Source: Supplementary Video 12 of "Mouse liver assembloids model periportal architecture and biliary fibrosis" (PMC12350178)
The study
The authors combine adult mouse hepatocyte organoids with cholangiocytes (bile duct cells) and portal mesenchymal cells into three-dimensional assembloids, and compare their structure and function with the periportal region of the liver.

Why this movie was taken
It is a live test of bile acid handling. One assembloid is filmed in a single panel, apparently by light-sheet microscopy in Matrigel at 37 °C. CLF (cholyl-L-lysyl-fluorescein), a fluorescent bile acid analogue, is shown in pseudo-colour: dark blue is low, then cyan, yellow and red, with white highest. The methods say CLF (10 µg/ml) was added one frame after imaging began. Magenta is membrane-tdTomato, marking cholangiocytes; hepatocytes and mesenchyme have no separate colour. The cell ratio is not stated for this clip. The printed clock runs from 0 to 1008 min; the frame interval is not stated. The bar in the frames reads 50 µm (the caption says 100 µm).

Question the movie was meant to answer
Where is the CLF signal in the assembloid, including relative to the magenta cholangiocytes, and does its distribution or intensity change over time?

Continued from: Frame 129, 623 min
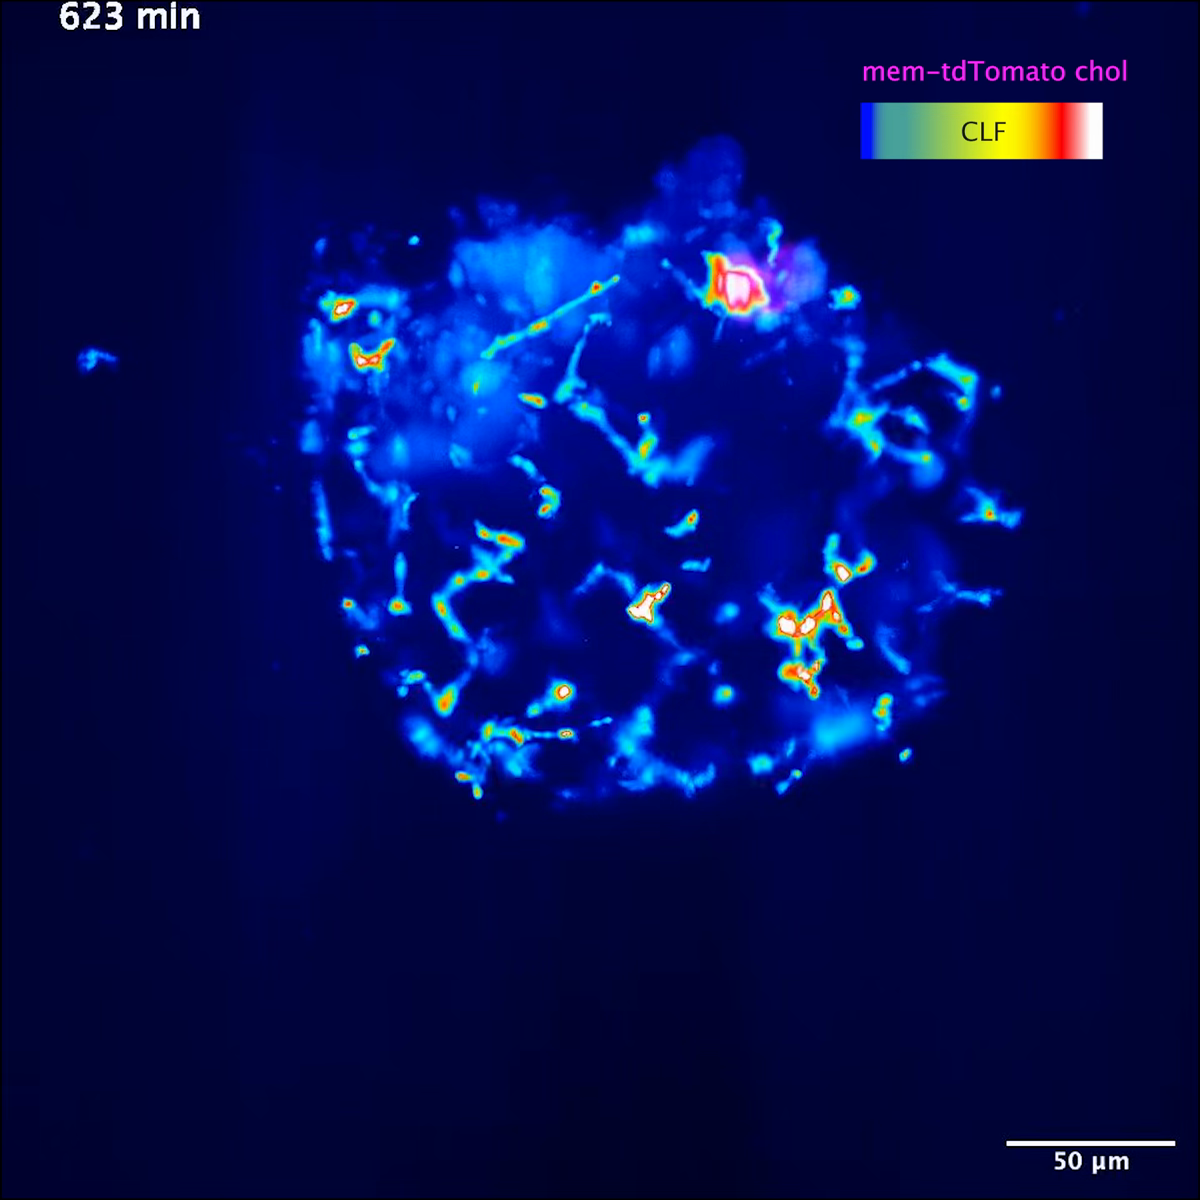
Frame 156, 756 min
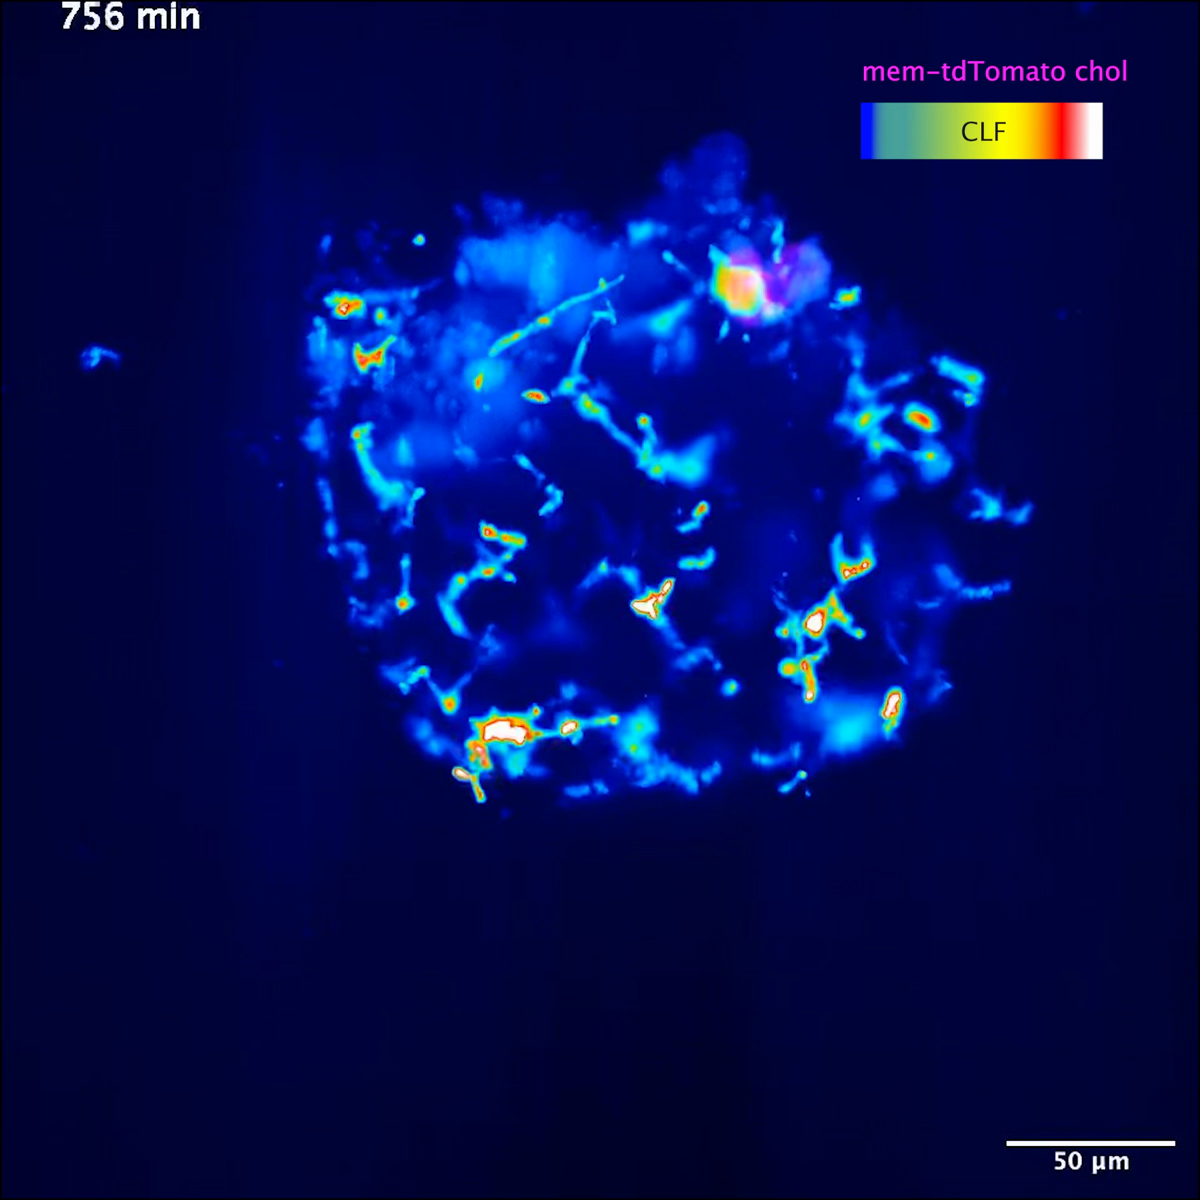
The hepatocytes release canalicular CLF abruptly at two sites. Between 623 and 630 min the upper limbs of the branched network lose about 40% of their signal, and a saturated oval of roughly 7 by 12 µm appears against them; it has shrunk by 637 and is gone by 644. The match in timing and place suggests a canaliculus discharging into a bleb, a side lumen or a damaged hepatocyte. In obstructed mouse liver the apical membrane can rupture and let bile leak (PMC6341458), but no rupture is resolved here. The network reloads, loses signal mainly between 693 and 735 min, then partly recovers.

The lower network goes through a full fill, empty and refill cycle. It loads from 623 min, saturates by 665, swells to 700 and loses about three-quarters of its CLF by 707, then is saturated again by 756. A short branch at the margin fills and empties with it, so the two probably share a lumen. Slow loading and abrupt loss fit steady secretion interrupted by contraction or brief leakage; no outflow is visible. The recurring spot above disappears by 665 min as this network gains CLF, but the network was already filling and refills later without it, so that source is not required.

The cholangiocyte compartment dims by about 693 min, then declines more slowly and becomes rounder. Unlike its first cycle, it has not emptied, so leakage or export may be roughly balanced by supply, although a cell retaining CLF would look similar.

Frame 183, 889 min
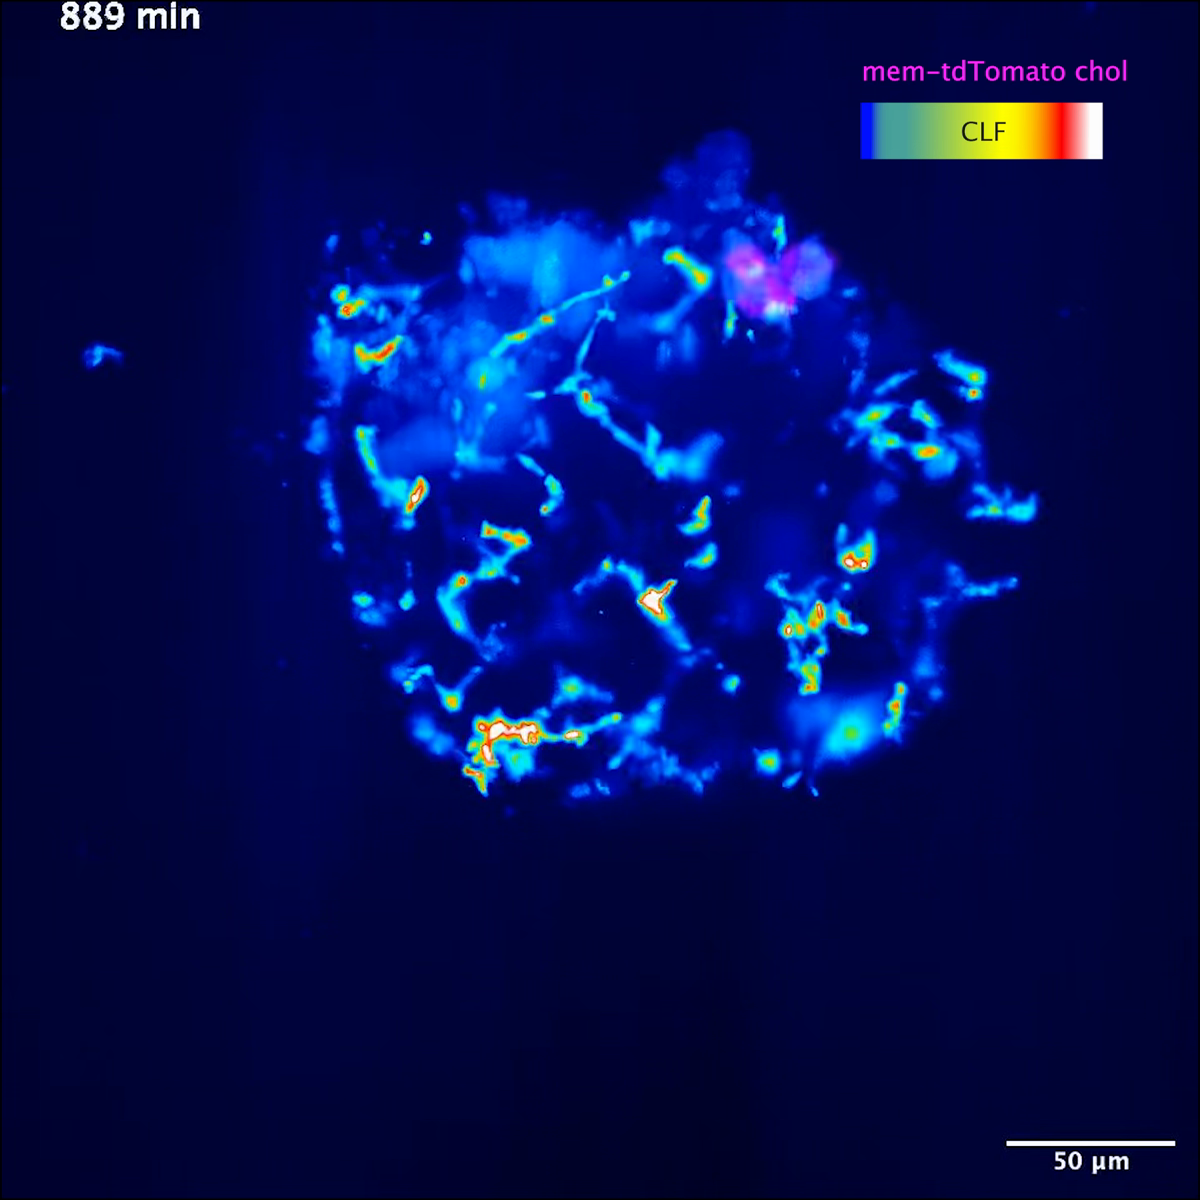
The cholangiocyte cluster empties its CLF compartment a second time. Its intermediate load holds until about 819 min, drops by nearly half within 14 min and is gone by 889, leaving the rounded membrane-tdTomato outlines in view. As in the first cycle, a pale body of similar size persists for some time after the drop, so dye is lost before shape. Two rounds of slow holding and faster loss at one site favour a lumen that leaks or exchanges its contents, although release by a cell or a shift in depth would look similar.

Two hepatocyte-side canaliculi fill around this loss. A short branch abutting the cluster, close to the branch seen in the first cycle, loads from about 763 min, is brightest at 833–868 and dims by 889, while a second canaliculus brightens mainly by 868–889. CLF could be backing up behind a closed outlet or flowing back, or hepatocytes may simply be secreting into segments not open to the pool.

Hepatocytes keep cycling CLF locally. The lower network loses about half its signal between 798 and 805 min, then refills by 868–889. The recurring spot above it peaks at 847 and is lost by 868, with only a small gain in that network, which was already refilling. The branched network empties limb by limb: its upper limb dips near 840 and recovers, whereas its lower limb stays loaded until 875, then dims abruptly by 889.

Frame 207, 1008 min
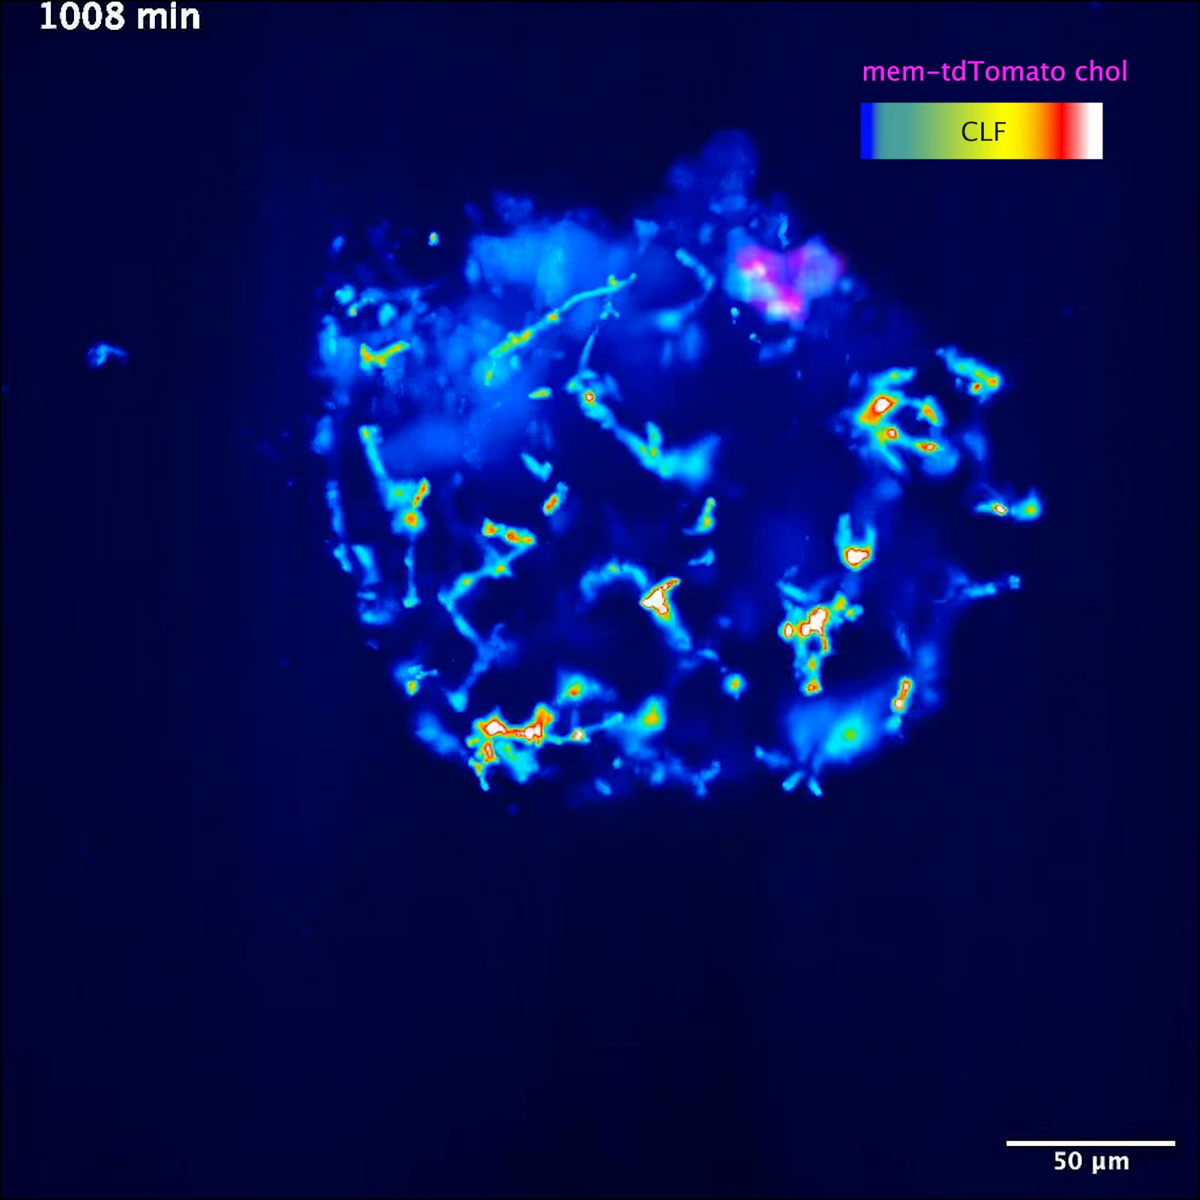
Hepatocytes are still loading and releasing CLF at the end, but the cholangiocyte cluster does not take on a third bright load. The short canaliculus on its hepatocyte side stays loaded to about 931 min, then dims by 966 and ends as a thin, weak track. Only pale CLF overlaps membrane-tdTomato, so this emptying gives no matching gain in the presumed duct lumen; CLF may have leaked or drained elsewhere.

The hepatocytes' peripheral network nearest the cholangiocytes fades by 931 min, then refills to a saturated focus by 987. The V-shaped canaliculus dips by 896–910 and recovers to saturation by 1008. The upper limb of the branched network dips to 966 and then regains saturated foci, while its lower limb stays mostly emptied. These staggered recoveries fit continued secretion into separately emptying segments and argue against bleaching as the main cause of loss. Recovery is not universal: a pair of peripheral canaliculi on the far side loses most of its long-held CLF, with only slight refilling of one by the end, so secretion there may have slowed or the lumens may have opened.

The recurring spot saturates at 966 and has emptied by 973, yet the lower network shrinks in brightness too. Across the movie the spot's abrupt losses bring no consistent gain there, which argues against regular discharge into it. Overall, canalicular cycling is well supported, whereas delivery into a cholangiocyte lumen remains plausible but unproven.

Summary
Hepatocytes probably take up CLF and pump it into canaliculi, sealed channels between them. Transporter action is known from liver; the movie shows only where CLF collects. At 0 min CLF already fills separate, branching tracks, and this layout is largely kept to 1008 min while the filling of each segment changes. The lower network saturates by 665 min, loses about three-quarters of its CLF between 700 and 707 and is saturated again by 756. The branched network dims to a low at 567 min, is saturated by 602–623, then loses signal by 630 as a saturated oval briefly appears against it. Secretion interrupted by contraction or brief leakage would explain this.

The small cholangiocyte cluster gains CLF from about 49 min, holds a saturated pool by 126 and a smooth oval at 252, then loses most of it by 371. It reloads from about 504 min, is near saturation by 581, holds a declining intermediate load from about 693 to 819 and is empty by 889. No third bright load follows by 1008 min. A lumen fed by canaliculi is plausible, but the flow itself is not visible.

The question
The movie answers the question partly. It clearly shows where CLF is: mostly in canaliculus-like tracks among the hepatocytes, and intermittently at the cholangiocyte cluster. Intensity changes over time in both places. Overlap with membrane-tdTomato is strong at 252 and 756 min, but weak at 497 and 1008 min, so cholangiocyte loading is reversible and does not build up steadily.

The best evidence for transfer is one step: between 189 and 196 min a canaliculus abutting the pool loses about four-fifths of its CLF as the pool's saturated area grows fourfold. It is a single coincidence, with some brightening elsewhere in the same step. In the second cycle hepatocyte-side canaliculi instead fill as the pool empties, so backflow or separate filling is also possible. Direct uptake from the medium is less likely, because in a companion film of a structure with aberrant architecture the cholangiocytes stay almost free of CLF while the hepatocyte region fills. Lumen, loaded cell and depth overlap remain unresolved. Because tracks are bright at 0 min, initial uptake is also missed.

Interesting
1. The cholangiocyte compartment loads twice, each time holding CLF for hours before a faster loss over about 14–30 min. A pale body of similar size remains after each drop, so dye may leak out or exchange rather than being squeezed out. The repeat is clear, but the mechanism is uncertain. Volumetric imaging with a tight-junction or apical marker would separate a lumen from a loaded cell.

2. Canalicular segments fill and empty out of step, which suggests local control rather than one connected, pressurised network. In cultured human hepatocyte-like cells, canaliculi open and close every 20–30 min through myosin activity under ROCK and MLCK (PMC4867683). The lower network's abrupt losses here, near 560, 700 and 798 min, are about 100–140 min apart, so they may be rarer releases rather than single beats. Confidence in the asynchrony is high; its cause is unknown. Myosin or ROCK inhibition with imaging faster than the present 7 min would test contraction, BSEP/MRP2 inhibition would test refilling, and photobleaching one segment would test connectivity.

3. Broad areas near the assembloid edge keep diffuse CLF from 0 to 1008 min, including beside the long straight canaliculus. These hepatocytes may retain CLF because they export it poorly, perhaps through weak polarity or injury. In the companion film of an aberrant structure, the hepatocyte region fills diffusely and with round bright bodies instead of tracks, which fits this idea. Confidence is low, since out-of-focus signal looks similar. Optical sectioning with membrane, viability and BSEP/MRP2 staining would decide.

